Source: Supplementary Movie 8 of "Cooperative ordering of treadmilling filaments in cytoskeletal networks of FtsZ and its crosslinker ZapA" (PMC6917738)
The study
The authors rebuild part of the bacterial cell division machinery from purified proteins, without cells. FtsZ, a tubulin-like protein that forms treadmilling filaments, is attached by its membrane anchor FtsA to a flat supported lipid bilayer on glass, with ATP and GTP. They test what the FtsZ-binding crosslinker ZapA does to the filaments and their network.

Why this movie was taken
It is a FRAP (fluorescence recovery after photobleaching) experiment on ZapA. ZapA carries the dye Cy5 (magenta); brightness reports labelled ZapA at the membrane. FtsZ is not displayed in a separate colour. After about 15 min, when the pattern had reached steady state, a small area was bleached with a strong laser; its position and the bleaching moment are not marked in the frames provided. Single panel (the supplement says "right", but there is no second panel). TIRF microscopy, one frame about every 0.11 s, 150 frames, printed clock 0 to 16.39 s. Scale bar 10 µm.

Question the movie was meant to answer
What happens over time to the ZapA signal in the bleached area, and on what timescale, compared with the surrounding pattern?

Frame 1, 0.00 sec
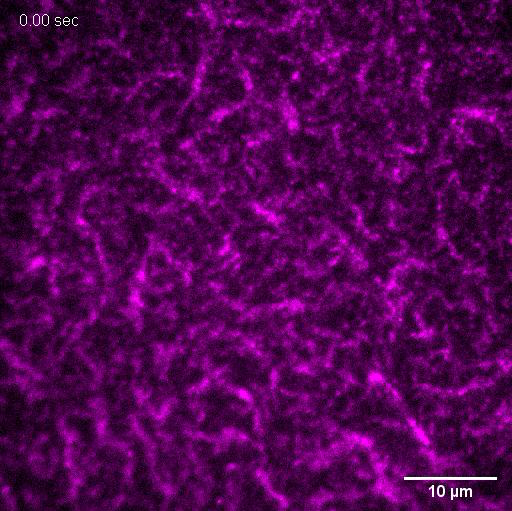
FtsZ polymerises with GTP into polar filaments, which FtsA holds on the bilayer through its ATP-dependent membrane binding. From other work, these filaments treadmill: subunits join at one end and leave at the other, so the pattern moves while each subunit stays put. ZapA, typically a tetramer, has no membrane anchor of its own and bridges neighbouring FtsZ filaments. Cy5-ZapA at the membrane therefore mostly reports where it is docked on FtsZ.

ZapA now decorates a connected network of curved, branching streams, several micrometres long, with dimmer gaps between them. The brightest stretches probably mark thicker bundles or crossings, where more filaments offer binding sites, though FtsZ itself is not shown. One frame cannot show treadmilling, but this organisation fits the steady state described after about 15 min.

Bleaching will destroy dye on the ZapA in one area without removing the protein. Signal can return only if unbleached ZapA arrives, by exchange with solution, by movement along the membrane, or on newly grown filaments. The speed of return separates a crosslinker that stays locked on FtsZ from one that binds only transiently. No clear dark patch interrupts the network, including in the close-up, so this looks like the state before bleaching.

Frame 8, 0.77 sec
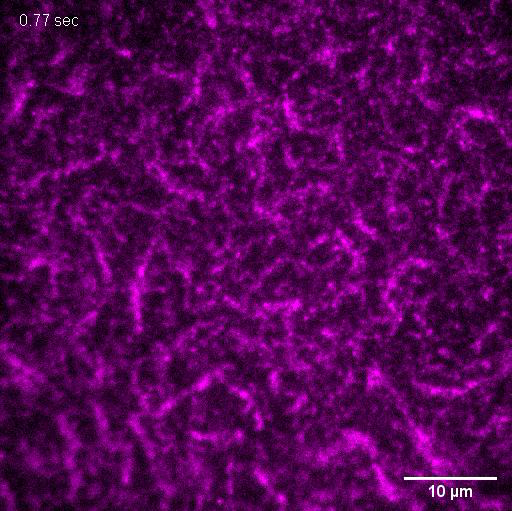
ZapA decorates a network that keeps its layout while the signal along individual streams flickers within a second. The curved bundle at the upper right and the hooked one below it persist, and the average level in the later patch area is steady to within a few percent, as expected at steady state.

In other reconstitutions, FtsZ treadmills at tens of nanometres per second, which would shift the pattern by less than 0.1 µm here, so treadmilling cannot explain the flicker. Large bundle movements are also unlikely: in the study's FtsZ movie with ZapA, on the same printed clock, the FtsZ pattern is almost unchanged from frame to frame. The flicker therefore probably reflects labelled ZapA binding and leaving, together with photon noise from a weak signal.

Short bright stretches near the centre that fade are part of this flicker. No bounded dark patch marks a bleach, so these losses cannot serve as a recovery baseline.

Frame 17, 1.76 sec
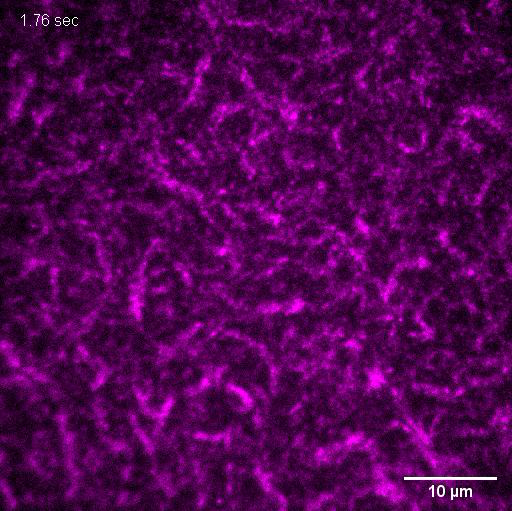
The ZapA-decorated network stays at steady state, with its main bundles and the links between them in place under the flicker. The central bundle, the upright bundle to its left and the node at the lower right keep their ZapA throughout this second, probably because many FtsZ filaments there offer many docking sites. The left arm of the arched stream at the lower centre also keeps its average labelling, even when a single frame shows it as separate pieces.

A thin curved stream several micrometres long stands out above that arch near the end. It is present more faintly in the earlier frames, so ZapA is brightening an existing track by about twofold rather than marking a new filament, and growth at treadmilling speed could not build such a length in this time. ZapA loading, or chance clustering of a few labelled molecules, could do it.

No bounded dark area has appeared, so recovery still cannot be judged.

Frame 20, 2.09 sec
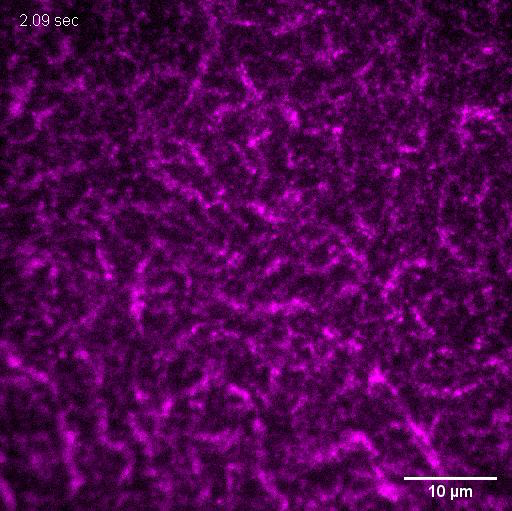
ZapA labelling fluctuates on fixed tracks: the strong bundles hold their places while a weaker stream dims within a tenth of a second. The bright node and the diagonal bundle beside it persist. The thin curved stream at the lower centre stays clear until 1.98 s, then loses about a third of its contrast and looks broken at 2.09 s, falling back to the level it had in the first second.

Treadmilling would cover only about 0.01–0.02 µm in this time, so filament loss is not the cause. Bundles lifting off the membrane is a poor explanation too, since FtsZ bundles in the study's matching FtsZ movie hold still on this timescale. Rapid ZapA binding and unbinding, with photon noise on a thin stream, is more likely.

The average signal in the field is unchanged and no bounded dark patch is present, so this is still the pre-bleach baseline.

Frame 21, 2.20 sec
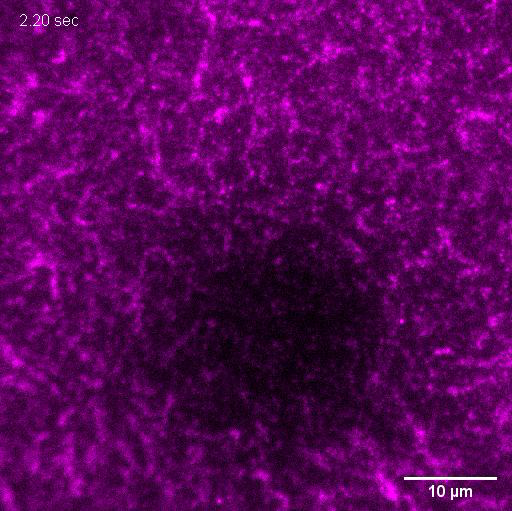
The laser has now destroyed the Cy5 on most ZapA in one soft-edged patch, about 25 µm wide at half depth with a darker core, so this frame starts the recovery measurement. Signal in the core, relative to its surroundings, falls to about a fifth of its earlier level. The streams and the bright node in and beside the patch lose signal together, unlike the earlier piecemeal flicker. Bleached ZapA probably still sits on the FtsZ filaments, since light that kills the dye need not detach the protein.

The faint specks and stream fragments inside could be dye that survived the soft beam edge, or unbleached ZapA that has already arrived.

Outside, ZapA still decorates FtsZ, but the pattern has lost all the short-lived resemblance that neighbouring frames normally share. The printed clock therefore probably skips at least about a second around the bleach, which would hide the earliest recovery. The brighter haze outside the patch comes largely from the display being rescaled in each frame.

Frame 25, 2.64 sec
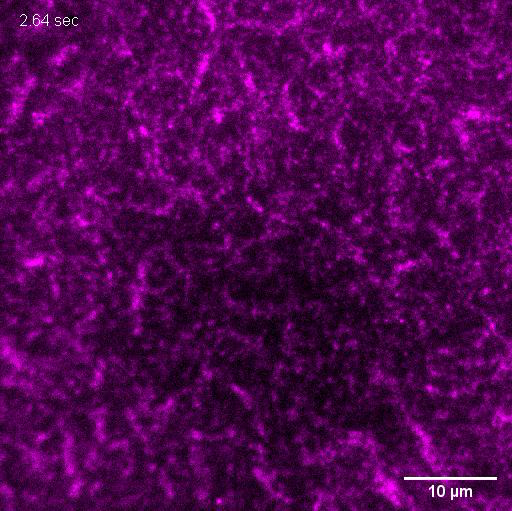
Fluorescent ZapA is already returning to the bleached patch: about a third of the lost signal is back within about 0.4 s. Faint ZapA-decorated streams and specks appear inside the patch as well as at its margin, and the core refills about as fast as the edge. Below the core, a short stream brightens on the course of a bundle that was labelled before the bleach, and an arched stream above it shows early, also on its old track.

Treadmilling would advance only about 0.02 µm in this time, so newly grown filament cannot refill a patch this wide. The return within the interior favours unbleached ZapA arriving from solution and docking on FtsZ as bleached molecules leave, or on free sites. Unbound ZapA in the TIRF layer could add to the haze, but a rigidly locked crosslinker would not return this widely. The dimming of the surroundings is mostly the display rescaling as the patch refills, not loss of ZapA there.

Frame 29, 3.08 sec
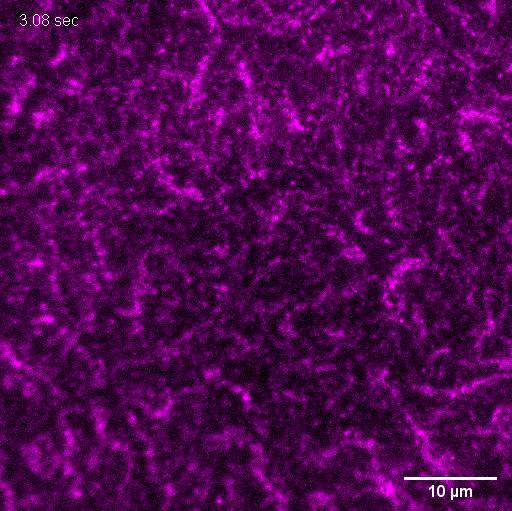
ZapA keeps exchanging on the FtsZ network, and about 0.9 s after the first bleached frame roughly half of the lost signal has returned. The patch is still clearly darker than its surroundings, but dim ZapA-decorated streams run through it. The return shows no front closing in from the margin: core and edge recover in step. Crossing roughly 10 µm in this time would require diffusion of tens of µm²/s, plausible for protein in solution but too fast for ZapA bound to membrane-held filaments. Resupply from solution therefore remains the best explanation, with a residence time on FtsZ probably around a second. High-speed AFM of purified ZapA on FtsZ gives 0.3–0.7 s for isolated molecules and about 4 s next to neighbours (PMC12216130).

At the patch's right margin, the hooked bundle seen before the bleach becomes labelled again, in pieces that join. ZapA reloading onto an existing bundle fits this better than growth.

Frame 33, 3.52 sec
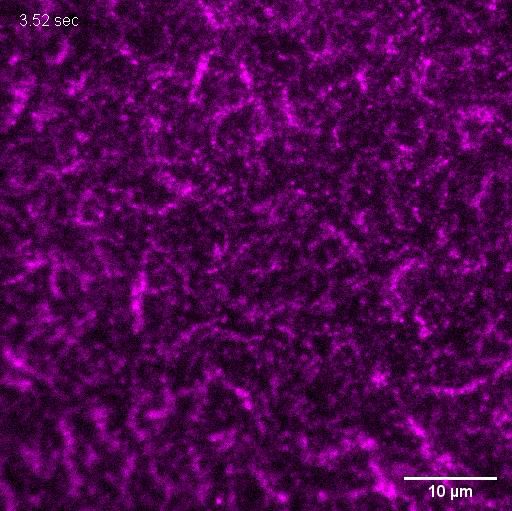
ZapA exchange has brought back about 60–70% of the lost signal 1.3 s after the first bleached frame, leaving the bleached patch still visibly short of its surroundings. Faint streams and specks fill the whole interior with no side clearly lagging. The pace is slowing, as expected when the supply of bleached ZapA still to be replaced runs down.

The upright bundle to the left, which lies in the soft edge of the bleach, regains its earlier brightness in this interval and keeps it. Within the patch's upper part, ZapA traces an arched stream toward the hooked bundle, then shows it more weakly. Since streams outside the patch flicker just as quickly, one brightening stream is not evidence of recovery; the patch-wide average is. The time from the bleach itself may be longer than the printed clock suggests.

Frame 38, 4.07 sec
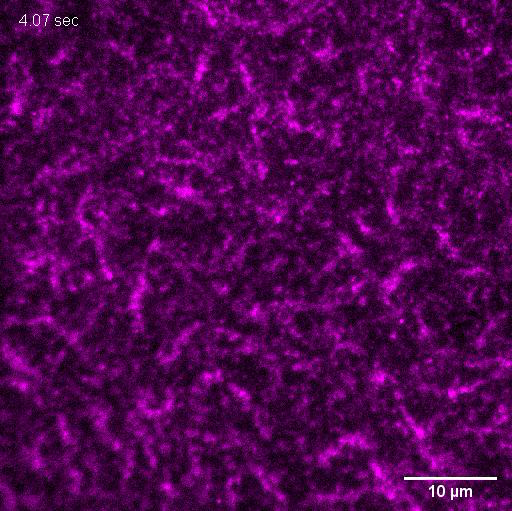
ZapA exchange has replaced about three quarters of the bleached signal 1.9 s after the first bleached frame. Short ZapA-decorated pieces in the patch's right half now resemble ordinary streams outside, which makes the patch look nearly healed, but its average is still about a quarter below the pre-bleach level. Recovery is slowing yet not finished, so a plateau cannot be claimed.

The refilled streams lie on earlier tracks. ZapA on the lower-half stream and on both limbs of the arch below the core gains contrast, and the thin stream to the left of the patch follows a course already traced before the bleach. The arch and upright bundle vary from frame to frame without losing their paths. Probably fresh ZapA is docking on FtsZ bundles that stayed where they were while their dye was dark.

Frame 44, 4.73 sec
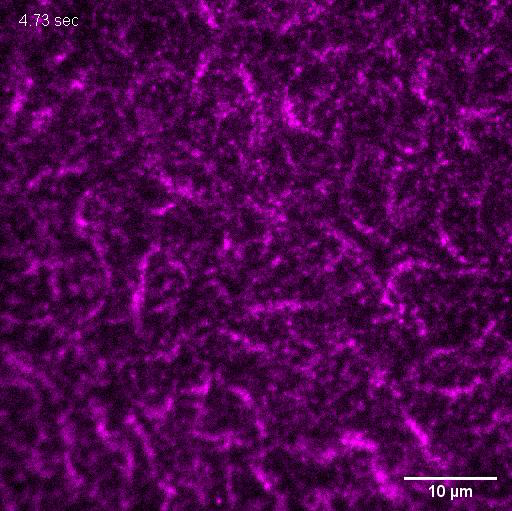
ZapA labelling in the bleached patch has reached about 85% of its earlier level relative to the surroundings, 2.5 s after the first bleached frame. Single streams already stand out as they do outside: the line across the patch's lower half is back to its pre-bleach contrast, on its old course. The remaining deficit is spread over the patch and is easily lost in the flicker, but it is still there, so exchange is nearing completion rather than at a plateau.

Below the core, ZapA again traces the long arch and the diagonal bundle with the spot beyond it, where it did before the bleach. Pieces that seem to join or part in single frames lie on these existing tracks, so they probably reflect uneven ZapA loading and not filament ends growing. The upright bundle keeps a steady average labelling.

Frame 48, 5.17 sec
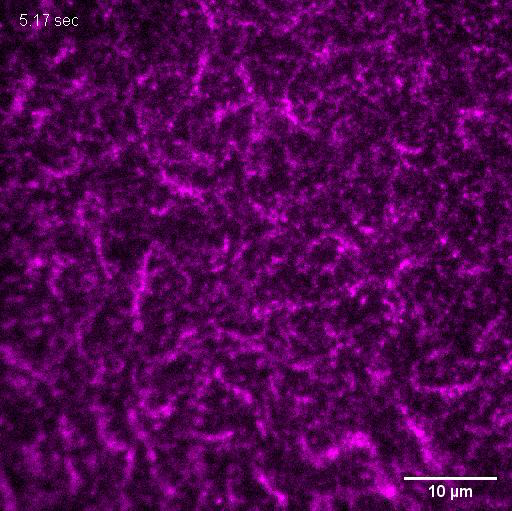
ZapA exchange has restored close to 90% of the pre-bleach level in the patch, about 3 s after the first bleached frame. The interior is hard to tell from the surrounding network by eye, although its average is still about a tenth low. Recovery is now slow compared with the frame-to-frame flicker, which is what a one-step exchange should look like once most bleached molecules have gone.

The stream across the patch's lower half keeps its recovered contrast on its old course, even in frames where it looks beaded. In the patch's right half, ZapA traces a curve resembling a partial ring, while the hooked bundle at the right margin is weaker than usual. The upright bundle holds its place. Gains and losses side by side suggest ZapA redistributing over a standing FtsZ network more than further recovery.

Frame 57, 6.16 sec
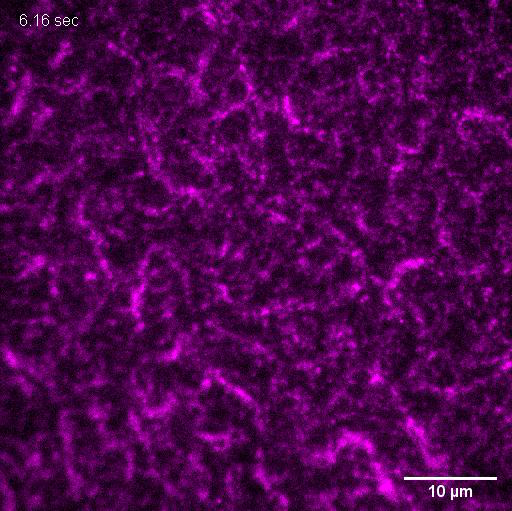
ZapA labelling of the bleached patch stays near 85–90% of its pre-bleach level about 4 s after the first bleached frame, so the last tenth is being replaced slowly or unevenly. By eye the interior already blends with its surroundings, which supports fast exchange but could conceal a small fraction that turns over more slowly.

Under this nearly steady average, several ZapA streams fade and return in the same place. The hook at the right margin, weak a second ago, is labelled again as a hook about 5 µm across. The stream across the patch's lower half keeps its level with flicker. The diagonal bundle below the core and the upright bundle persist. Averaged over this second, the network has the same layout as in the preceding one, so these changes probably reflect ZapA occupancy and noise on standing FtsZ tracks, with FtsZ itself not shown.

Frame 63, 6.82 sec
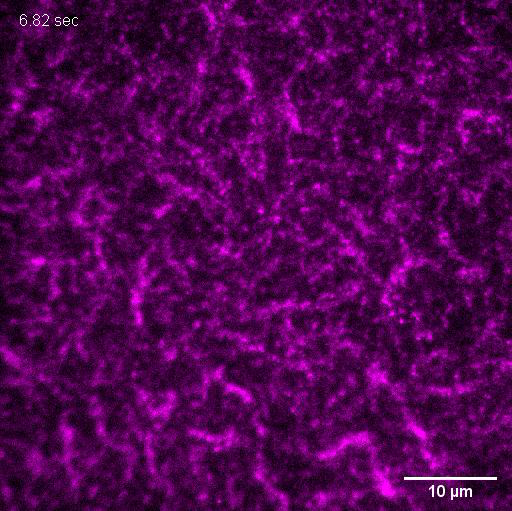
ZapA gains a little more on its surroundings inside the former patch, reaching about 95% of the pre-bleach level by about 4.6–4.8 s after the first bleached frame. The gain is too small to see by eye, but it shows that exchange was not complete a second ago. A single process with a time constant of about 1.6 s describes the return so far, so a separate slow ZapA population is not required.

The network holds its layout. The stream across the patch's lower half stays on one line and the hook at the right margin is more strongly labelled than before. The upright bundle loses about a quarter of its contrast at 6.49 s and recovers at once, within the usual flicker. Its arched top also weakens without disappearing. Persistent tracks with changing brightness fit FtsZ bundles that outlast individual ZapA binding events.

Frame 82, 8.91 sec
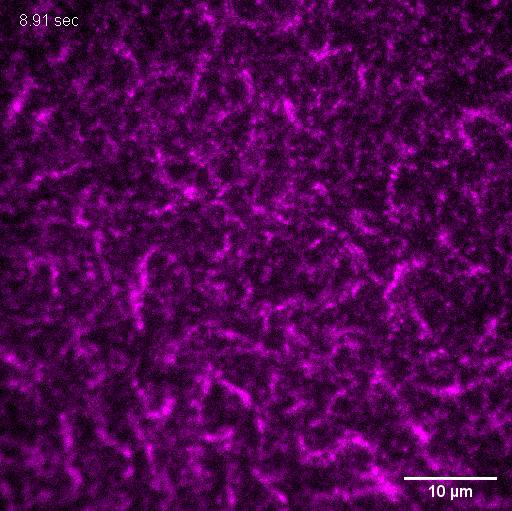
ZapA exchange reaches its plateau in this interval: from about 7 s, some 5 s after the first bleached frame, the former patch stays at about 95–100% of its pre-bleach level relative to the surroundings. Little ZapA can therefore be locked on FtsZ for longer than this. Dye loss from imaging cannot be judged, because the display is rescaled in every frame.

The FtsZ network carrying this exchange is probably almost stationary. The diagonal bundle below the patch, the cup-shaped one to its left and the upright bundle all stay in place. ZapA on the link between cup and diagonal bundle dims around 8.4 s, yet averaged over half-second windows the link remains. The stream across the patch's lower half seems to extend far to the left in single frames, but ZapA there stays weak. These links look transient because they carry less ZapA, so noise and binding fluctuations interrupt them more easily.

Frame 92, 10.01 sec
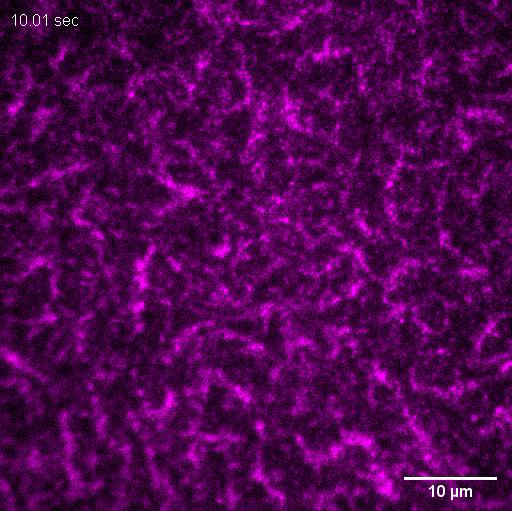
ZapA exchange remains at its plateau about 7.8 s after the first bleached frame. The former patch keeps about 95–100% of its pre-bleach level relative to its surroundings, so any slowly exchanging fraction is at most a few percent.

Even strongly labelled FtsZ bundles vary in how much ZapA they show. The upright bundle loses about a third of its contrast at 9.8 s, and the diagonal bundle and the hook at the right margin dip around 9.7 s. Each returns on the same course within a few tenths of a second. This suggests no sharp division between durable bundles and transient links: the difference is probably one of degree, set by how many docking sites a bundle offers. The stream across the patch's lower half keeps its course and average contrast. ZapA turning over on longer-lived tracks fits this; whole bundles moving is unlikely, because FtsZ in the study's matching FtsZ movie shows no comparable flicker.

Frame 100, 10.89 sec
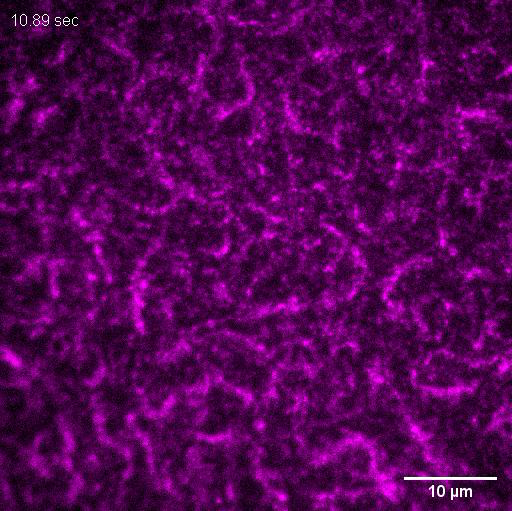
ZapA labelling stays at its plateau about 8.7 s after the first bleached frame, with the former patch within about 5% of its pre-bleach level, so nothing points to a substantial slowly exchanging fraction.

ZapA remains unevenly shared across the standing FtsZ network. The link between the cup-shaped and diagonal bundles below the patch is now weaker than it was earlier, at roughly half its pre-bleach contrast, although single frames from 10.34 to 10.56 s can make it look rejoined. This slower decline lasts well beyond the flicker and probably reflects fewer FtsZ filaments or docking sites there. The diagonal bundle itself keeps its average labelling.

The upright bundle has returned to full contrast after its dip, and the hook at the right margin shows again as an open arc. Those fadings were therefore not lasting loss. Treadmilling would cover less than 0.1 µm here, too little to rebuild such stretches.

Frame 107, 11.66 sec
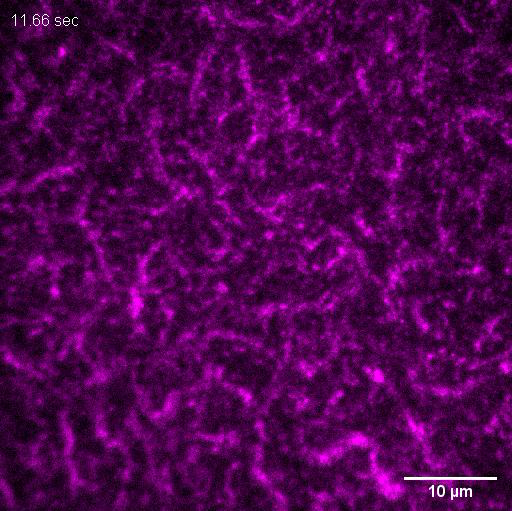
ZapA exchange holds its plateau about 9.5 s after the first bleached frame, and the former patch shows no delayed recovery phase.

Within the patch's right half, ZapA outlines much of a loop where the curved stream approaches the lower-half stream, clearest at about 11.0–11.1 s. By 11.44 s a straighter diagonal stream toward the hook at the right margin is more obvious. Both paths are present in averages of the preceding seconds, so ZapA is probably weighting one standing path over another, and nothing here requires FtsZ bundles to bend or shift sideways. The lower-half stream keeps its course and contrast.

The link between the cup-shaped and diagonal bundles is at its weakest, about 40% of its pre-bleach contrast, so some connections do change over seconds. The upright bundle persists and the hook is somewhat weaker than average. Such local changes at a steady overall level fit slow remodelling beneath fast ZapA turnover.

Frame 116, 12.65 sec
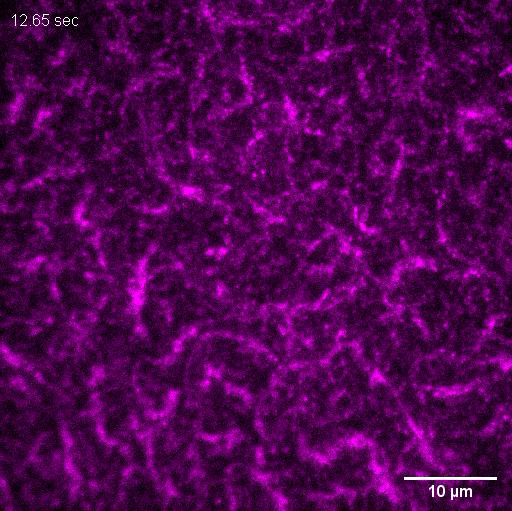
ZapA exchange stays at its plateau about 10.5 s after the first bleached frame, and a slowly exchanging ZapA fraction, if there is one, must be small.

ZapA traces the long arch below the core, over 10 µm long, on the course it has followed throughout the recovery. Single frames show it broken, for example in its right limb at 11.99 s, and continuous again by 12.65 s, but the average over this interval is an unbroken arch. The FtsZ track therefore probably never leaves; a few labelled ZapA molecules arriving or departing, plus photon noise, are enough to open and close such gaps. Treadmilling would cover less than 0.1 µm in this time.

Beyond the arch's right end, a wavy stream points toward the bright spot at 12.54–12.65 s, too recent to call stable. The link between cup and diagonal bundles starts to regain ZapA, and the upright bundle persists.

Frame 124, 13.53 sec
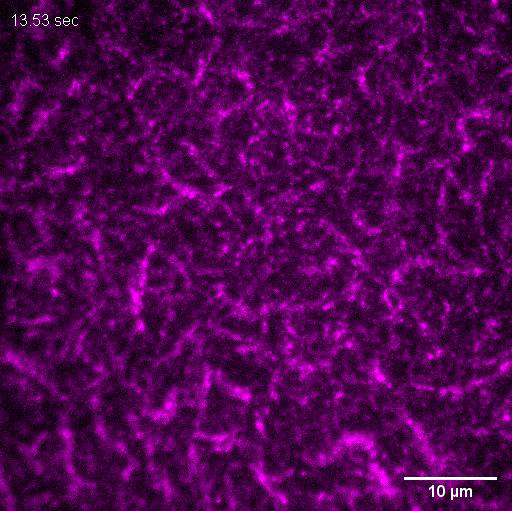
ZapA exchange stays at its plateau about 11.3 s after the first bleached frame, with the former patch matching its surroundings to within a few percent.

Below the core, ZapA keeps tracing the long arch. Its right limb is weak at 13.53 s, so the arch seems to part near its crown in that frame, yet averages over half a second still show it whole. A nearly straight stream appears to leave the diagonal bundle at 13.42–13.53 s. Treadmilling would add only tens of nanometres in that time, so any ZapA there must have loaded onto filaments already present.

The upright bundle loses about a quarter of its contrast at 13.20 s and is back by 13.42 s, again within the usual flicker. The link between the cup-shaped and diagonal bundles has meanwhile regained most of its labelling after a few weak seconds. That slower change is a better sign of real remodelling than the frame-to-frame breaks.

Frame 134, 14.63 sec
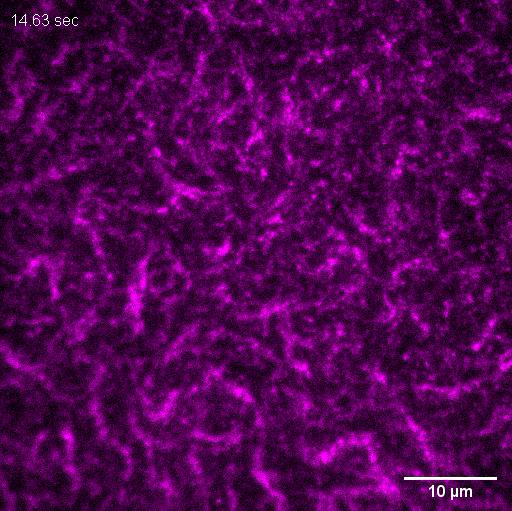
ZapA exchange stays at its plateau about 12.4 s after the first bleached frame, with no sign of a slow second phase.

The long arch below the core keeps its track. ZapA shows it in pieces in some frames and joined over the crown at 14.41 s, but its average labelling over this second is no lower than before. The stream across the patch's lower half likewise stays on its old course. The nearly straight stream from the diagonal bundle is no longer clear, so it was probably a chance alignment or a brief loading. Below the diagonal bundle, ZapA traces a curve toward the stream beneath it, as it did in earlier seconds.

Near the patch's left margin, a small hook stands out from 13.75 s. It is faintly present in earlier averages, so ZapA has brightened an existing structure. These reversals fit changing ZapA occupancy on FtsZ bundles that hardly move; treadmilling would cover under 0.1 µm.

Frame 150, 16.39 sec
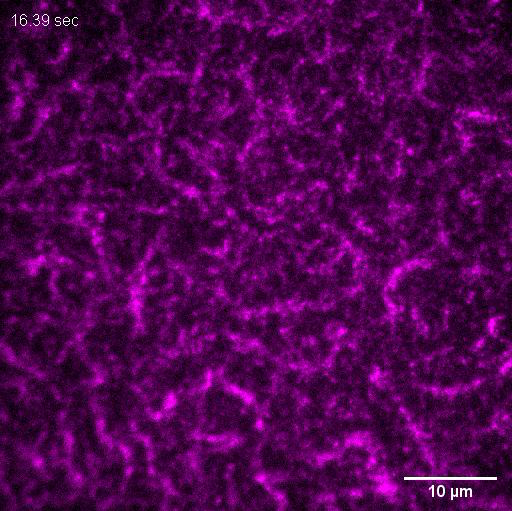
ZapA exchange stays at its plateau to the end of the movie, about 14.2 s after the first bleached frame, with the former patch at about 95–100% of its pre-bleach level relative to its surroundings. Half of the lost signal returned in about 1 s, about 85–90% by 2.5–3 s, and the rest by about 5 s, counted from the first bleached frame. ZapA therefore probably holds FtsZ filaments together through many brief contacts, leaving the network crosslinked but free to remodel.

The network beneath this exchange changes slowly. The upright bundle, the hook at the right margin, the lower-half stream and the long arch all lie on the courses they had before the bleach, even though ZapA on the arch looks broken at 16.39 s. The diagonal bundle ends somewhat brighter than in the preceding seconds. Turnover on longer-lived FtsZ tracks is the best reading; proof would need FtsZ in the same field.

